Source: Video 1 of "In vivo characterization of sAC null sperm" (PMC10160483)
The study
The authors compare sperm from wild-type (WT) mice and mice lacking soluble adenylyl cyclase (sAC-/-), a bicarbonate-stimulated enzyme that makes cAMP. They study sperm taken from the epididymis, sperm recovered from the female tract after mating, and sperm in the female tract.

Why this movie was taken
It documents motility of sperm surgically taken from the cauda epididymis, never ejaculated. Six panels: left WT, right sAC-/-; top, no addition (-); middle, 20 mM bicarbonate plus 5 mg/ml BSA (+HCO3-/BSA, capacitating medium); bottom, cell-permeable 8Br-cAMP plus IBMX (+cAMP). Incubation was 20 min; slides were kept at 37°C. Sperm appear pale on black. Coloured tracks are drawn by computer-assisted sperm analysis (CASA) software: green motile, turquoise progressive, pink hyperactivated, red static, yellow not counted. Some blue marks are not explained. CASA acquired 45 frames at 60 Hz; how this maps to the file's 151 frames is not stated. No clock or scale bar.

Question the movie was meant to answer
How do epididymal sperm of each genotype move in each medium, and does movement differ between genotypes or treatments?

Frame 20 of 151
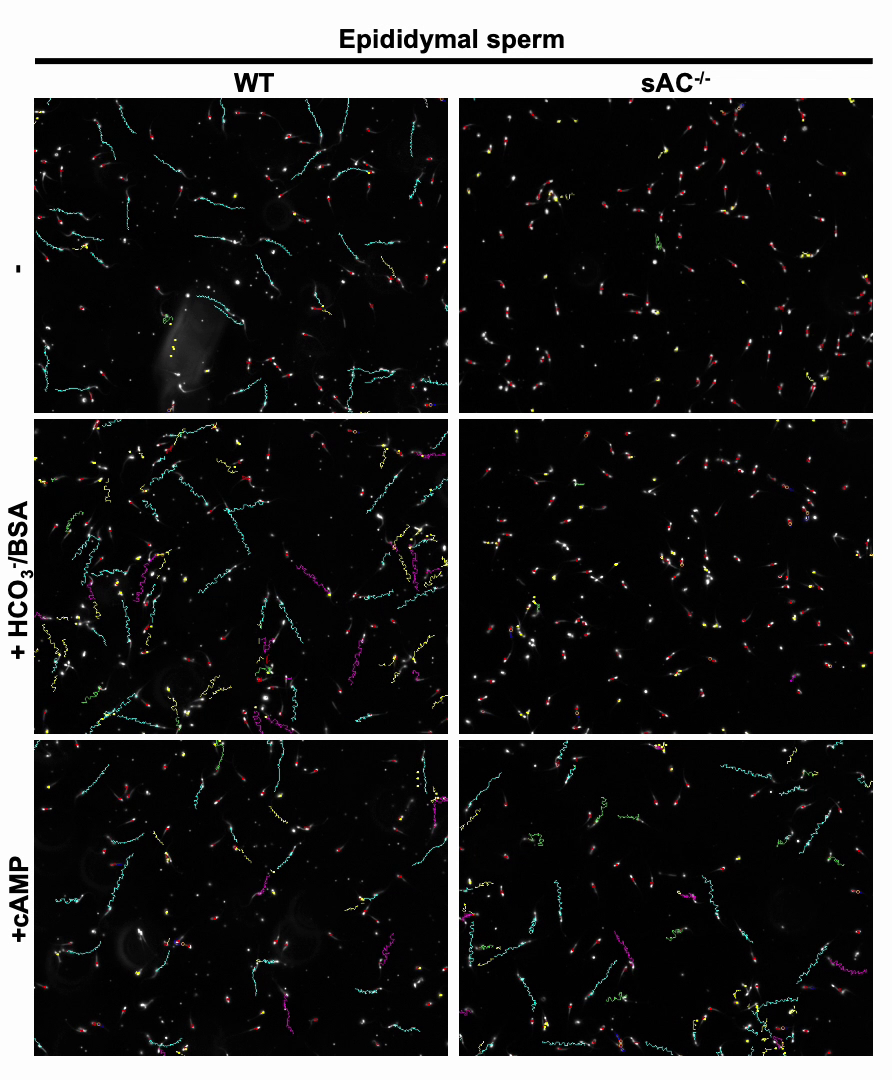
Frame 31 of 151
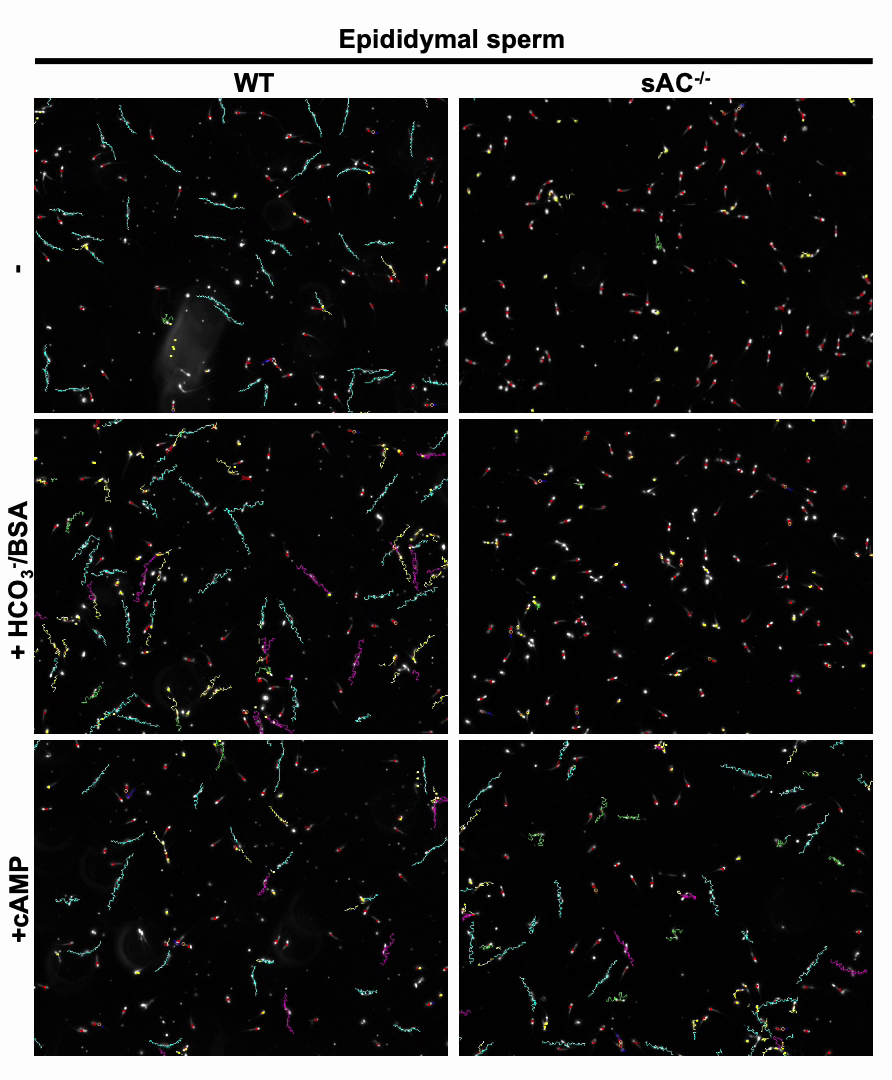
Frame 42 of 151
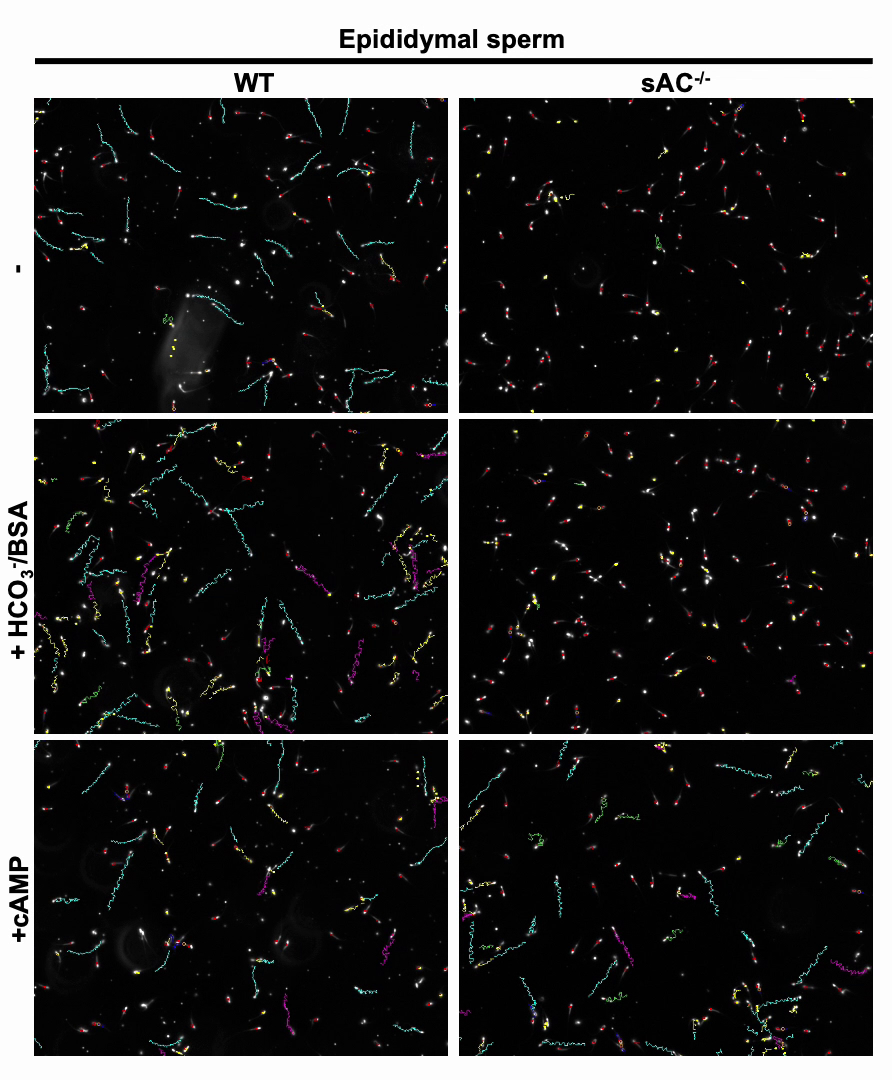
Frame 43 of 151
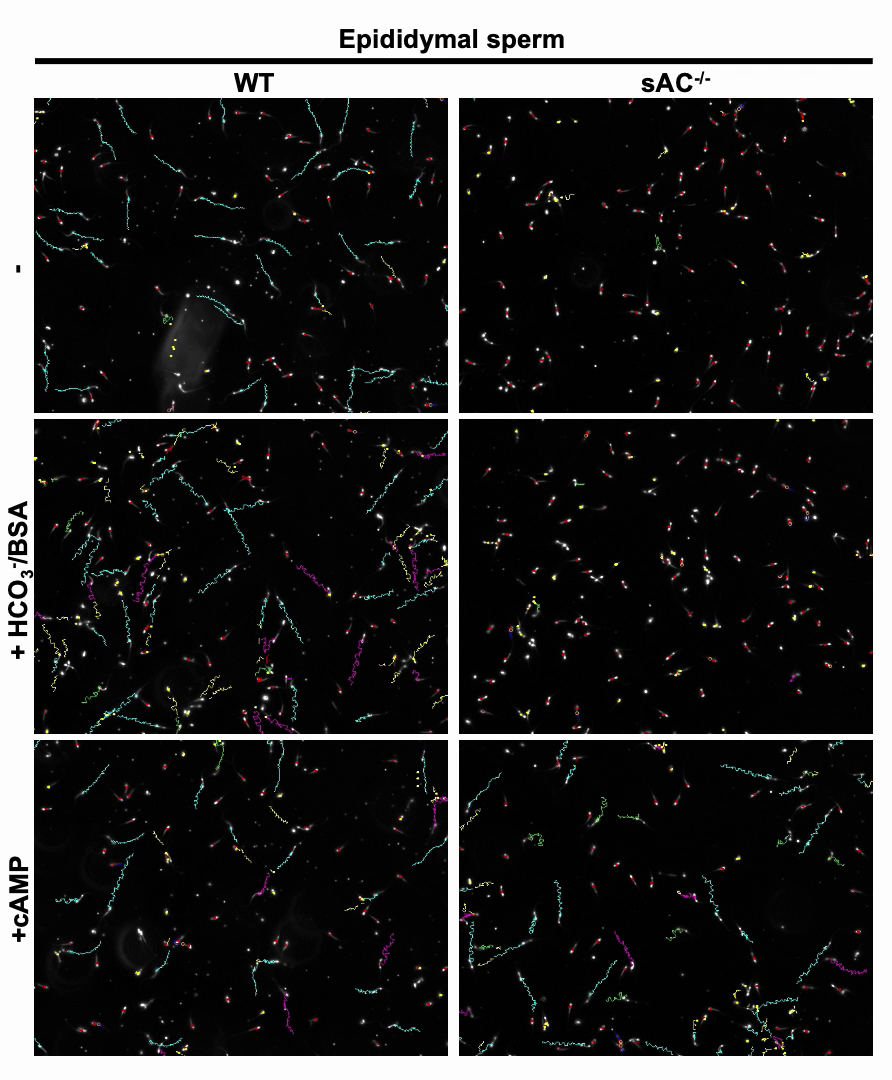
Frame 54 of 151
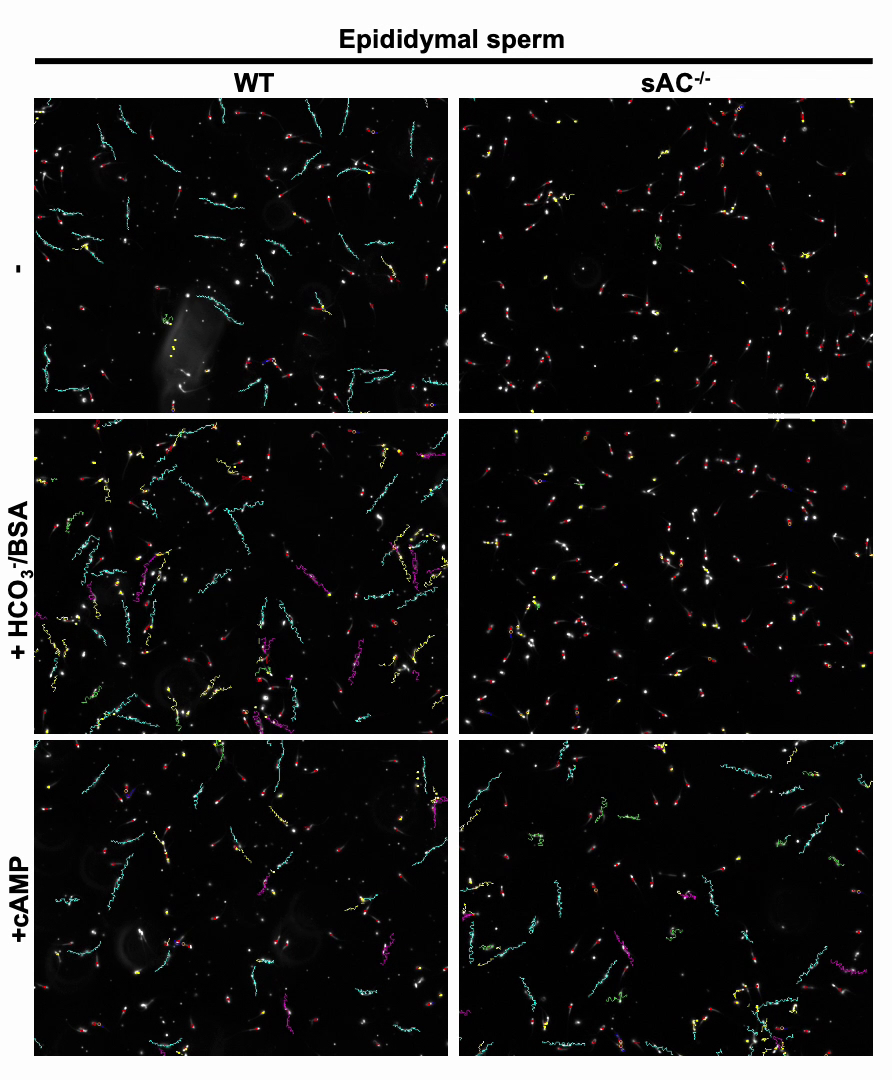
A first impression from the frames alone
Given cAMP, progressive sAC-null sperm out-travel WT sperm. Seen: sAC-/- progressive tracks with cAMP are about one and a half times as long as WT tracks in the same treatment and zigzag more widely. Simple rescue predicts equality. Inference: sperm that developed without sAC may be more sensitive to cAMP (altered PKA, phosphodiesterase or ATP reserve). Alternatively, WT sperm add their own sAC output to the analogue and overshoot an optimum, or this WT field or preparation was poor. One field each cannot decide.

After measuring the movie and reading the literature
CAMP-rescued mutant sperm: maybe wider zigzag, not farther
Mutant mouse sperm restarted with a cAMP analogue zigzag somewhat more widely than normal sperm given the same drug in the two movies available, but their apparent extra swimming distance reverses in the second movie.

Sperm lacking soluble adenylyl cyclase barely move until given a cAMP analogue. The first reader noticed that, once rescued, they seemed to swim farther and zigzag more widely than wild-type sperm in the same drug, and inferred hypersensitivity to cAMP. The two observations fare differently, and the inference is not supported.

The tests that would decide the matter cannot be run here: kinematics by animal, a dose series, and acute inhibition of the enzyme. The movie is a short clip, about 23 frames, looped, with a fixed track overlay, so there is one field per condition.

Distance does not hold. In the epididymal field the median null track is 1.56 times the wild-type one, but the mean ratio is 1.26 with a confidence interval touching 1, and 1.06 when all moving cells are included. In the ejaculated movie it reverses, to about 0.7, with 1 of 6 null tracks above the wild-type median.

The zigzag is wider in null sperm in both movies. In the epididymal field 16 of 18 null tracks exceed the wild-type median, but the distributions overlap and 14 of 27 measurement settings lose significance. In the ejaculated field 6 of 6 null tracks exceed all 9 wild-type tracks, at every setting, but that is six cells or so. Head tracking agrees in direction only (p 0.057 and 0.059). The differences are fractions of a pixel.

If it is real, the odd arm may be the wild type. In the epididymal movie, wild-type tracks with cAMP look untreated, while null tracks with cAMP match bicarbonate-treated wild type. Figure 2 shows that cAMP hardly changes wild-type percentages. The ejaculated movie fits less well: there the bicarbonate control is not detected, and rescued null sperm do not differ from untreated wild type. Wild-type sperm do respond to the analogue in phosphorylation and acrosome reaction at 60 minutes, so any lack of response concerns motility at 20 minutes. Cause is untested.

Hypersensitivity gains nothing: null sperm do not exceed activated wild type, and the group's 2025 paper found that wild-type sperm with the enzyme acutely inhibited recover at doses similar to null sperm, by percent progressive motility.

Rescue by cAMP is well known. The source paper measured velocities and head displacement but plots percentages. A difference in track width within cAMP I did not find in print; two field pairs cannot establish it, and the authors' existing CASA tables could.

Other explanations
1. Field, animal or preparation variation explains the zigzag (about 45%). For: one field per condition; sub-pixel effect; setting-dependent in epididymal sperm. Against: ratio above 1 in both preparations at every setting, and the same direction by head tracking.

2. Developmental hypersensitivity to cAMP, the first reader's inference (about 5%). For: nothing direct. Against: null+cAMP does not exceed WT+HCO3; PMC11855772 tested for chronic adaptation, and sperm from sAC-inhibited WT males recovered at doses similar to null sperm, by percent progressive; no obviously stronger null pPKA response on one blot, by eye.

3. WT overshoots an optimum by adding its own sAC output (about 2%). Against: no bicarbonate is added in the cAMP medium. For: ejaculated WT+cAMP tends narrower than untreated (p 0.055). Not excluded there, since those sperm met bicarbonate before recovery.

4. Selection of which null sperm restart or pass the progressive gate (about 3%, or a contributor). For: ejaculated null motility is about 10% v 28% in WT with cAMP, so the 6 tracks are a select few. Against: epididymal fractions are similar, and including all moving colours leaves ratios near 1.3.

5. Playback or drawing artefact. All panels loop at 23 frames; the null epididymal +cAMP panel has 17 near-duplicate frame pairs, which could affect head tracking but not the static overlay.

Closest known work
PMC11855772 (opened), the nearest: same group and CASA settings, 1 mM 8Br-cAMP + 0.5 mM IBMX for 30 min. Same: cAMP rescue beside WT, with dose series; both knockout lines recover progressive motility to the WT extent, and inhibitor-treated sperm at similar doses. Differs: main figures report percent progressive motility; no zigzag or velocity comparison in the text read. Its figures and supplement were not viewed.

PMC9929232 (passages read): cAMP/IBMX rescues percent motility of inhibitor-treated mouse sperm.

PMC4298566 (passages read): light-made cAMP restores beating in Slc9a10-null sperm; 10 mM analogues also raise Ca2+ through CatSper, a caveat for 8Br-cAMP.

Marquez & Suarez 2008, cited by the paper, not opened. Left as new, if real: a genotype difference in track width within +cAMP, in two field pairs.

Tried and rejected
- 'One and a half times longer' as a general effect: fails on means, all moving colours and movie 2.
- Whole-track width after cubic detrending: inflated by merged tracks (WT HCO3 mean 5.6 px); replaced by a local window with merged blobs dropped.
- Pixels per length as a path-length proxy: 0.97 and 1.47 in the two movies; inconsistent, not used.
- Claim that the epididymal zigzag is firm: withdrawn after the settings sweep.
- Head tracker: counts more progressive cells than CASA (54 v 32 in untreated WT); direction check only.
- Conversion to micrometres: no scale bar, not attempted.

